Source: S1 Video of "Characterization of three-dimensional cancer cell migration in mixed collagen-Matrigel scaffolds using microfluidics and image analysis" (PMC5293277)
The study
The authors embed H1299 human lung cancer cells in hydrogels inside a microfluidic device, film them, and use image analysis to test how gel composition, serum and integrin-blocking antibodies relate to migration.

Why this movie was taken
It is a sample time-lapse from one condition, a CM hydrogel (2 mg/mL collagen I plus 2 mg/mL Matrigel) with 20% serum medium in the side channels and no blocking antibody. Single panel: phase contrast (grey) with GFP fluorescence (green), stably expressed by the H1299 cells. Coloured lines are computed cell tracks, not a stain. The dark-edged squares are device posts, 100 µm per side, between the central gel chamber and the medium channels above and below. 2D images, 5x objective; the methods give one image every 15 min for 12 h, but no clock or scale bar is visible and the file's frame count does not match this exactly, so timing per frame is unsure.

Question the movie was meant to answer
Do cells embedded in this gel move during the recording, and if so, how far and in which directions?

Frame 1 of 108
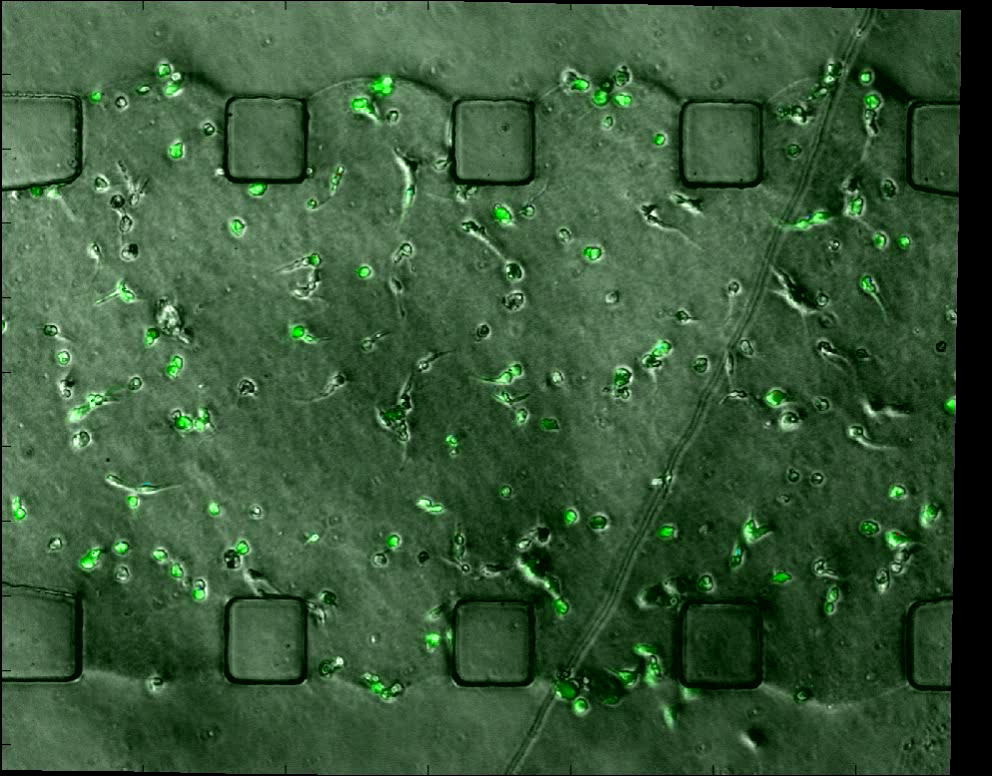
H1299 lung cancer cells are suspended in a mixed gel of fibrillar collagen I and laminin-rich Matrigel, held between two rows of posts and fed with serum from the medium channels on either side. In 3D matrices generally, a cell of this kind moves by extending an actin-driven protrusion, gripping the matrix through integrins (β1 integrins bind both collagen and laminin), and contracting actomyosin to pull its body and nucleus through the pores, sometimes cutting fibres with proteases. Here no integrin is blocked and serum is supplied from both sides, so the test is how far cells travel unhindered, and whether they favour any direction without an obvious one-sided cue.

The population is already mixed. Many cells are rounded, while others are spindle-shaped with thin processes reaching up to about a post's width (100 µm), so part of the population has probably gained traction on the matrix. These processes point in various directions, with no clear common axis. Cells lie singly through the gel, and in small groups, several at its curved edges between posts. GFP brightness varies, probably reflecting expression level and focal depth, and some cells show almost none. The tracks are barely begun, so shape suggests motility but displacement remains unshown.

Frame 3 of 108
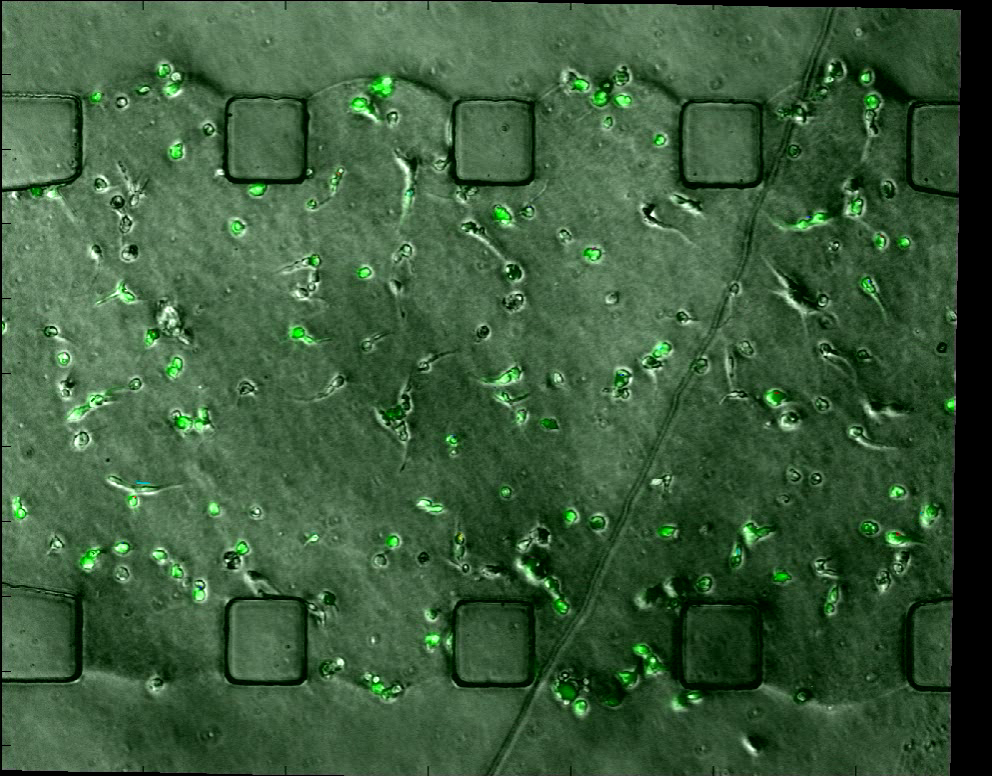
Over this short interval the H1299 cells are mostly holding position. Nearly all bodies, rounded and spindle-shaped alike, stay within about a cell diameter of where they were, and the long processes keep their direction. An elongated cell is therefore not necessarily a travelling one: it can hold a process in the matrix without yet dragging its nucleus forward, which in 3D gels is often the slow step. The short track segments fit this.

Small changes appear at cell edges, such as thin processes now showing on a branched cell in the right half of the gel, though the long strand partly covered it before. At the lower gel edge, a GFP-positive cell seems to have shifted toward the neighbouring post; whether it crawled or was loosely held and drifted is unclear.

The strand slid sideways by nearly half a post's width without carrying nearby cells, so it is probably not gel matrix under cell traction.

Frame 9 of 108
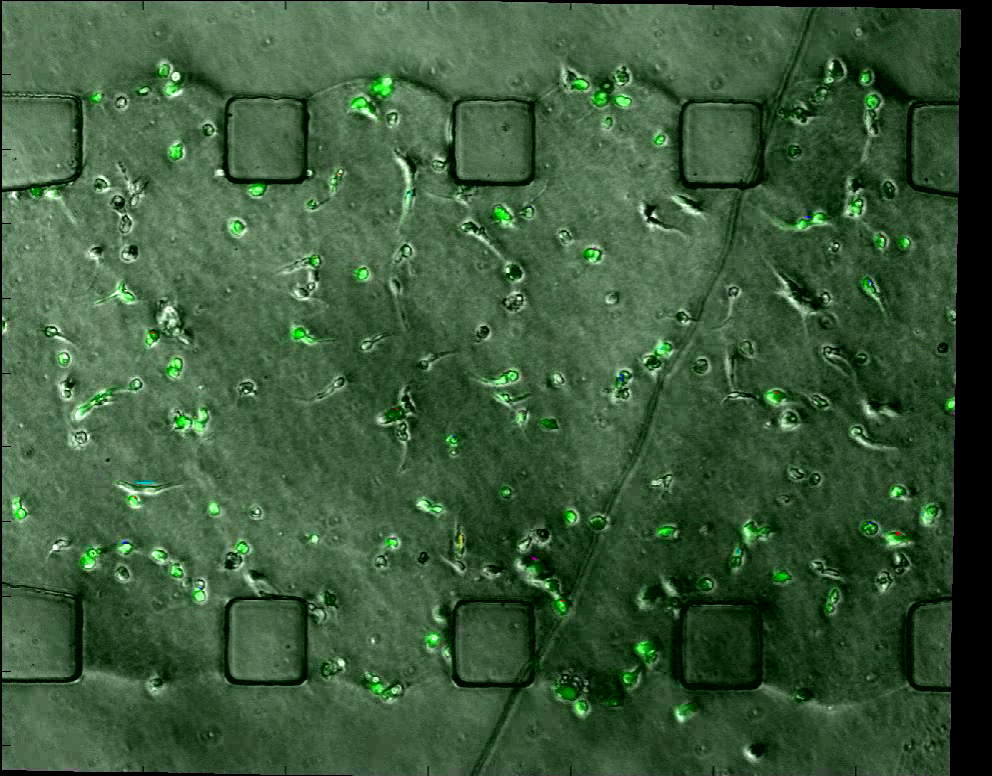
The H1299 cells are still remodelling their shape more than travelling. Most bodies remain within about a cell diameter of their earlier place, and tracks are still short stubs with no shared direction. A few cells rework their ends: a rounded cell near the left side of the gel now shows a short process, a small cell in the right half has lengthened, and the tracked spindle in the lower left has drawn in its blunt end while its opposite process stays extended. That last change would fit actomyosin pulling in a rear while the front keeps its integrin grip, but without clear net advance it could be simple shortening.

At the lower gel edge, a group of GFP-positive cells rearranges slightly, with one shifting toward the medium channel; crawling and loose drift remain indistinguishable.

The strand now visibly crosses a post, so it probably lies outside the gel. The long curved tail it uncovered on one cell was probably hidden, not newly grown.

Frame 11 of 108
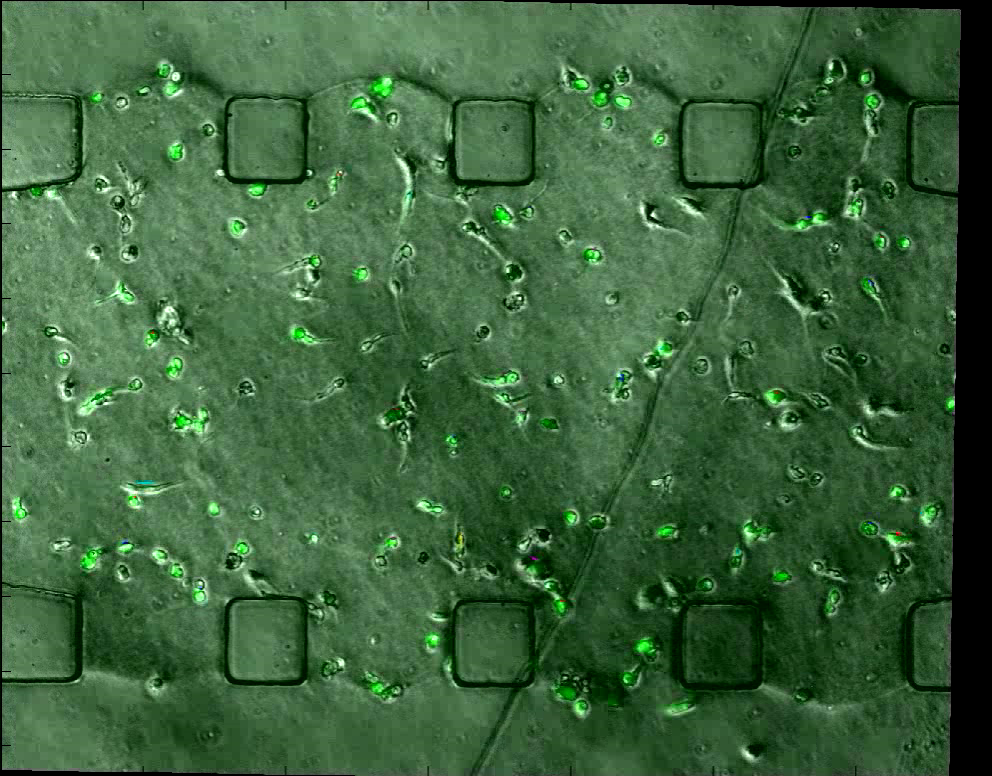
The H1299 cells are still probing the gel without travelling through it. Nearly all bodies stay within a cell diameter of their previous place, and the track stubs barely grow, while protrusions change faster, and in both directions. The branched cell in the right half now has a clearer thin process running down through the gel, and a fine process appears between two cells near the left side. Meanwhile a small cell in the lower left has lost its side process and become oval. Such turnover would fit actin-driven extensions that persist where integrins hold and withdraw where they do not, though a thin process can also enter or leave focus.

The tracked spindle in the lower left shortens slightly further at its blunt end, with its opposite tip still roughly in place, so net advance remains unproven. Just outside the lower gel edge, a compact GFP-positive cell now looks elongated along the gel–medium boundary. Its outline has already switched between upright, flattened and compact in earlier images, so it is probably a loosely held cell rocking on its attachment; one elongated image is not enough to call it spreading.

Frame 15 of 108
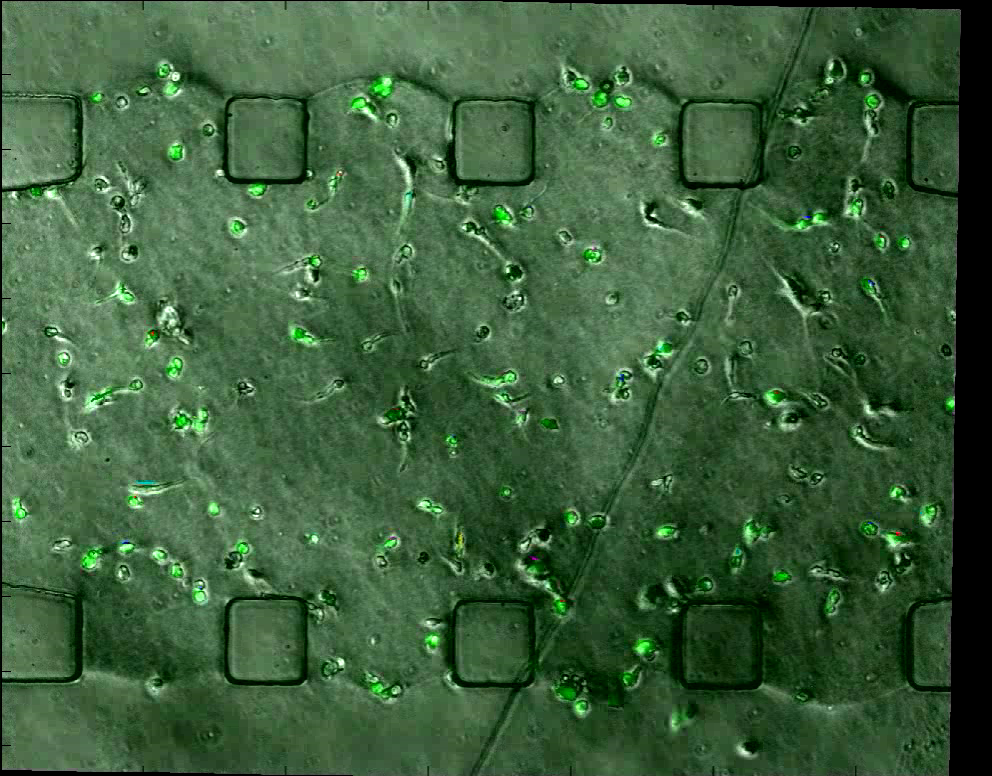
The H1299 cells inside the gel still hold their positions and mostly rework their ends. Nearly all bodies stay within a cell diameter of where they were, so traction is not yet carrying the population anywhere. The tracked spindle in the lower left is the best candidate for real advance: its blunt end has moved in further while its long tip stays out and may reach slightly farther. That fits rear retraction behind a gripping front, though the net shift is only about 10 µm. Near the right side, a cell now shows a fine process reaching toward its lower neighbour, which is probably extension, but could be a process coming into focus.

Just outside the lower gel edge, the elongated GFP-positive cell has turned upright, become irregular and dimmed as it shifted into the medium channel. Repeated turning like this fits a loosely attached cell tilting or drifting, and it should not count as 3D migration.

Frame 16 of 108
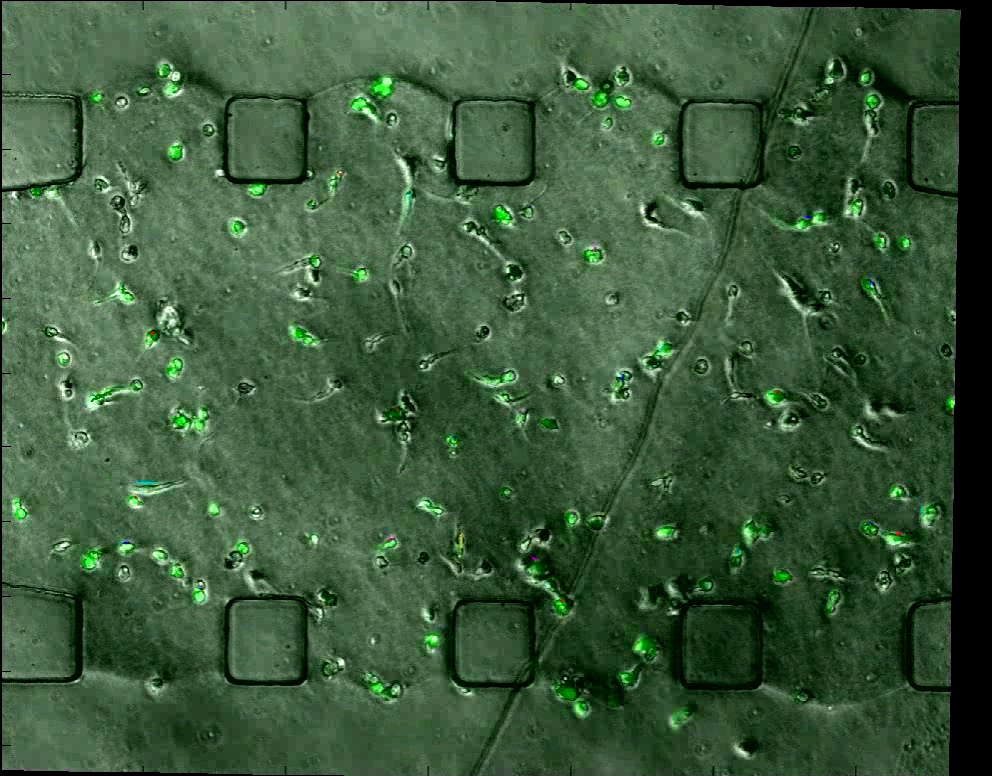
The H1299 cells are still anchored, changing shape faster than they change place. Nearly all bodies and long processes stay where they were, including the tracked spindle in the lower left, whose apparent advance has not clearly continued.

A few cells rework their outlines. A rounded GFP-positive cell in the upper left part of the gel now shows a short process on one side, and a tracked cell in the lower middle has a faint GFP-positive extension at its lower end. Both are probably actin-driven probes, though a change of focus could reveal them too. A weakly labelled cell beside a lower post has gone from lying flat to standing upright without leaving its place, consistent with pivoting or reshaping around a local hold.

The irregular cell just outside the lower gel edge has moved little further, so it is not drifting steadily and may still be tethered.

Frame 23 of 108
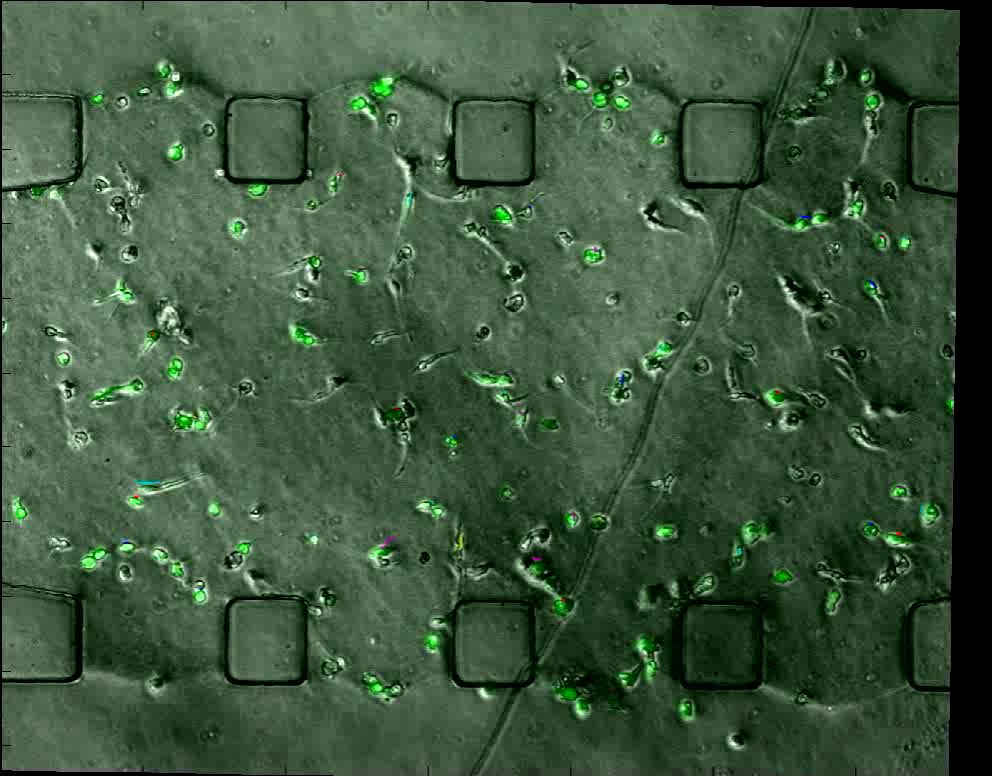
The H1299 cells are now extending more than before, and a few begin to convert that into net movement. The tracked spindle in the lower left gives the strongest evidence so far: its long tip has reached roughly 15–20 µm farther while its blunt rear followed by less, reviving the advance that seemed stalled. This is what gripping at the front and pulling in the rear would produce. A tracked GFP-positive cell in the lower middle has also shifted by about 15 µm, toward the lower posts, and now lies against an unlabelled round cell, so no shared heading emerges.

Other bodies stay put while protrusions lengthen. A small cell right of the gel's centre gains a long fine process, the spindle above a lower post sends one down to it, and a cell at the upper gel edge extends into the medium channel. Similar changes in several places favour actin-driven growth over focus shifts. Meanwhile a GFP-positive cell in the upper left has drawn its side process in to roughly half its length without losing it, so probing remains reversible.

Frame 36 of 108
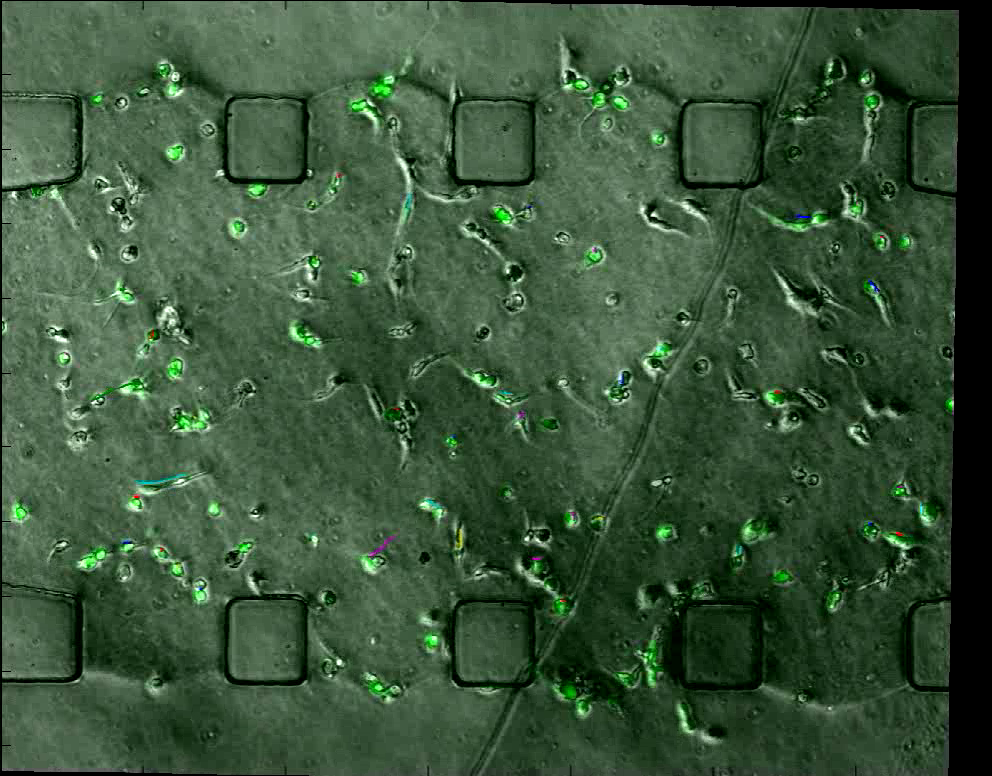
One H1299 cell adds travel in this interval, while most others, including the best earlier candidate, reshape in place. In the tracked lower-left spindle, a thick phase-bright body appears in the front half early in the interval and then stays still, while the rear stays beside its GFP-positive neighbour. The body may have been pulled quickly toward adhesions that hold, or a second cell lying end to end may have come into view. The spindle's track lengthens abruptly by about 20 µm when the shape hardly changes, so track length overstates the advance. The GFP-positive cell in the lower middle crept on by about 15–20 µm toward the lower posts, roughly across the spindle's axis, so directions remain individual.

Elsewhere protrusions turn over. The spindle above a lower post lost the process reaching down to it, yet a cell at the upper gel edge extended a process roughly 50 µm into the medium channel, probably along the device surface rather than through gel. Near the centre, a curved process now appears to link two cells, though 2D overlap cannot prove contact.

The cell just outside the lower gel edge has stretched to roughly 50 µm and stays nearby, so spreading on a surface or tethering now looks likelier than free drift.

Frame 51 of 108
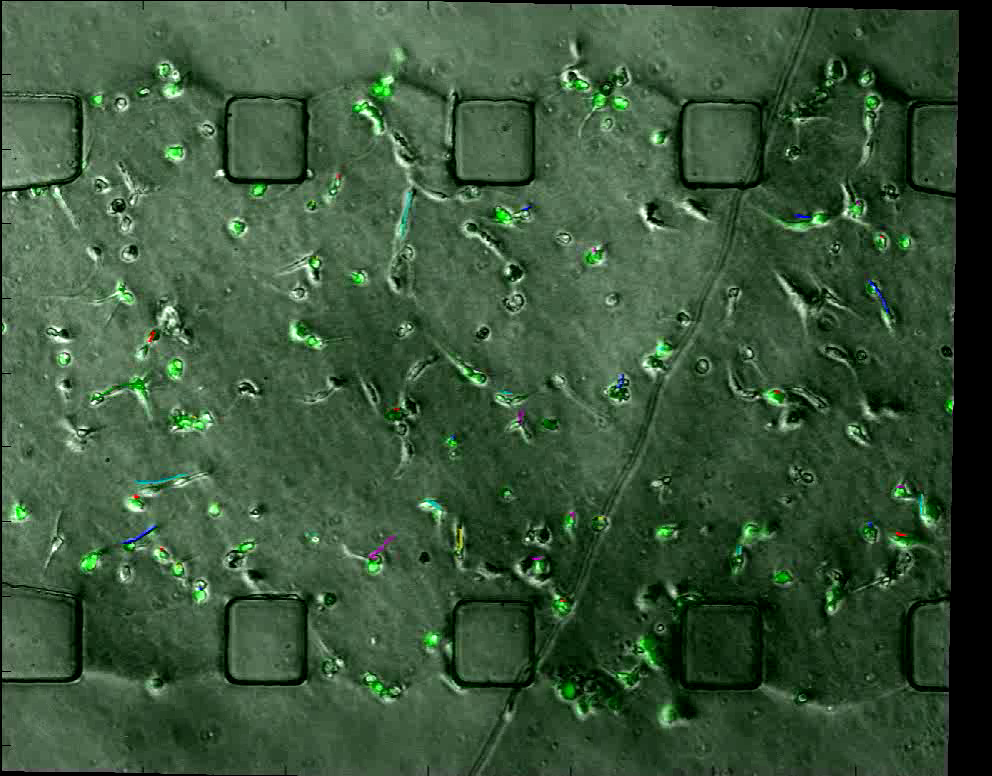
Two H1299 cells now clearly translocate, and each leaves something behind that stays put. On the right of the gel, a body slides roughly 25 µm toward the lower posts along a process that already existed, while the GFP-bright head of that spindle stays. A second, dimmer GFP signal travels with the moving body, so a cell is probably crawling away from an overlapping neighbour. Below an upper post gap, the long central spindle's GFP-positive part has advanced about 20–30 µm down the gel while the phase-bright part above it holds. A formerly round cell above has elongated and moved some 20–30 µm into line behind it. Both advances fit actomyosin hauling a body toward a gripping front, and the follower may be using matrix already opened or aligned.

By contrast, the lower-left spindle has stalled, and the lower-middle GFP-positive cell stays put while an unlabelled neighbour pressed against it sends a process back into the gel, so movement is probably episodic. A left-side spindle has become branched, as if testing several directions. A small cell's track nearby lengthens abruptly with little body displacement, so it may reflect reshaping or tracking error.

At the upper gel edge, the process into the medium has shortened to a thicker stub; the cell outside the lower edge has rounded, suggesting weakened attachment.

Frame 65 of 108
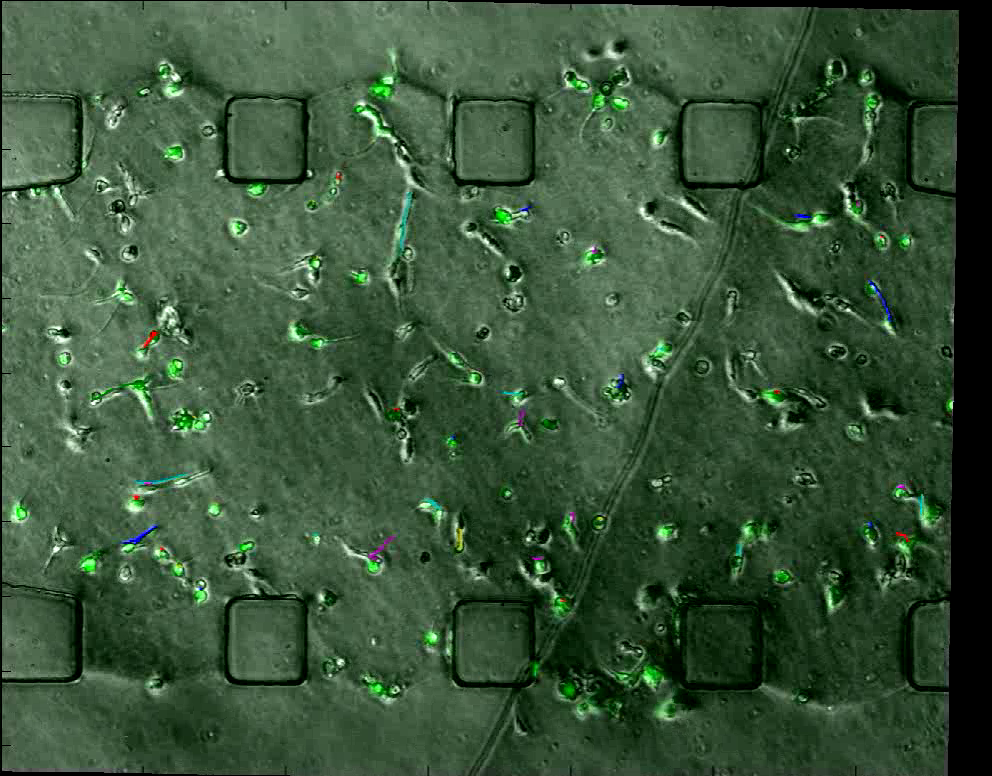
The long central H1299 cell keeps converting grip into travel inside the gel, while much of the population only reshapes. Its GFP-positive front moves another 20–25 µm down the gel. Behind it, a GFP-positive cell stretches in from the gel edge to meet the follower, so several cells now lie in file along one line, as a shared path or aligned matrix might produce. A curved process linking the file to a cell under the upper post lets go; which cell owned it is unclear. The right-hand mover slows, adding only about 10 µm. The lower-left spindle and lower-middle GFP-positive cell remain stalled, supporting episodic movement.

Elsewhere a compact cell below an upper post stretches into a spindle roughly 50 µm long, and a lower-left spindle becomes branched. Near the lower right, a long cell pulls in its connecting process; another on the right loses its curved tail. Extension and retraction still run side by side.

At the lower gel edge, an elongated GFP-positive cell compacts and shifts toward the medium. At the upper edge, a cell emerges from a gel-edge group along its earlier process and moves roughly 50 µm within the medium channel. A second rounded body beside it forms as that outer process shrinks, so process retraction explains the pair better than division.

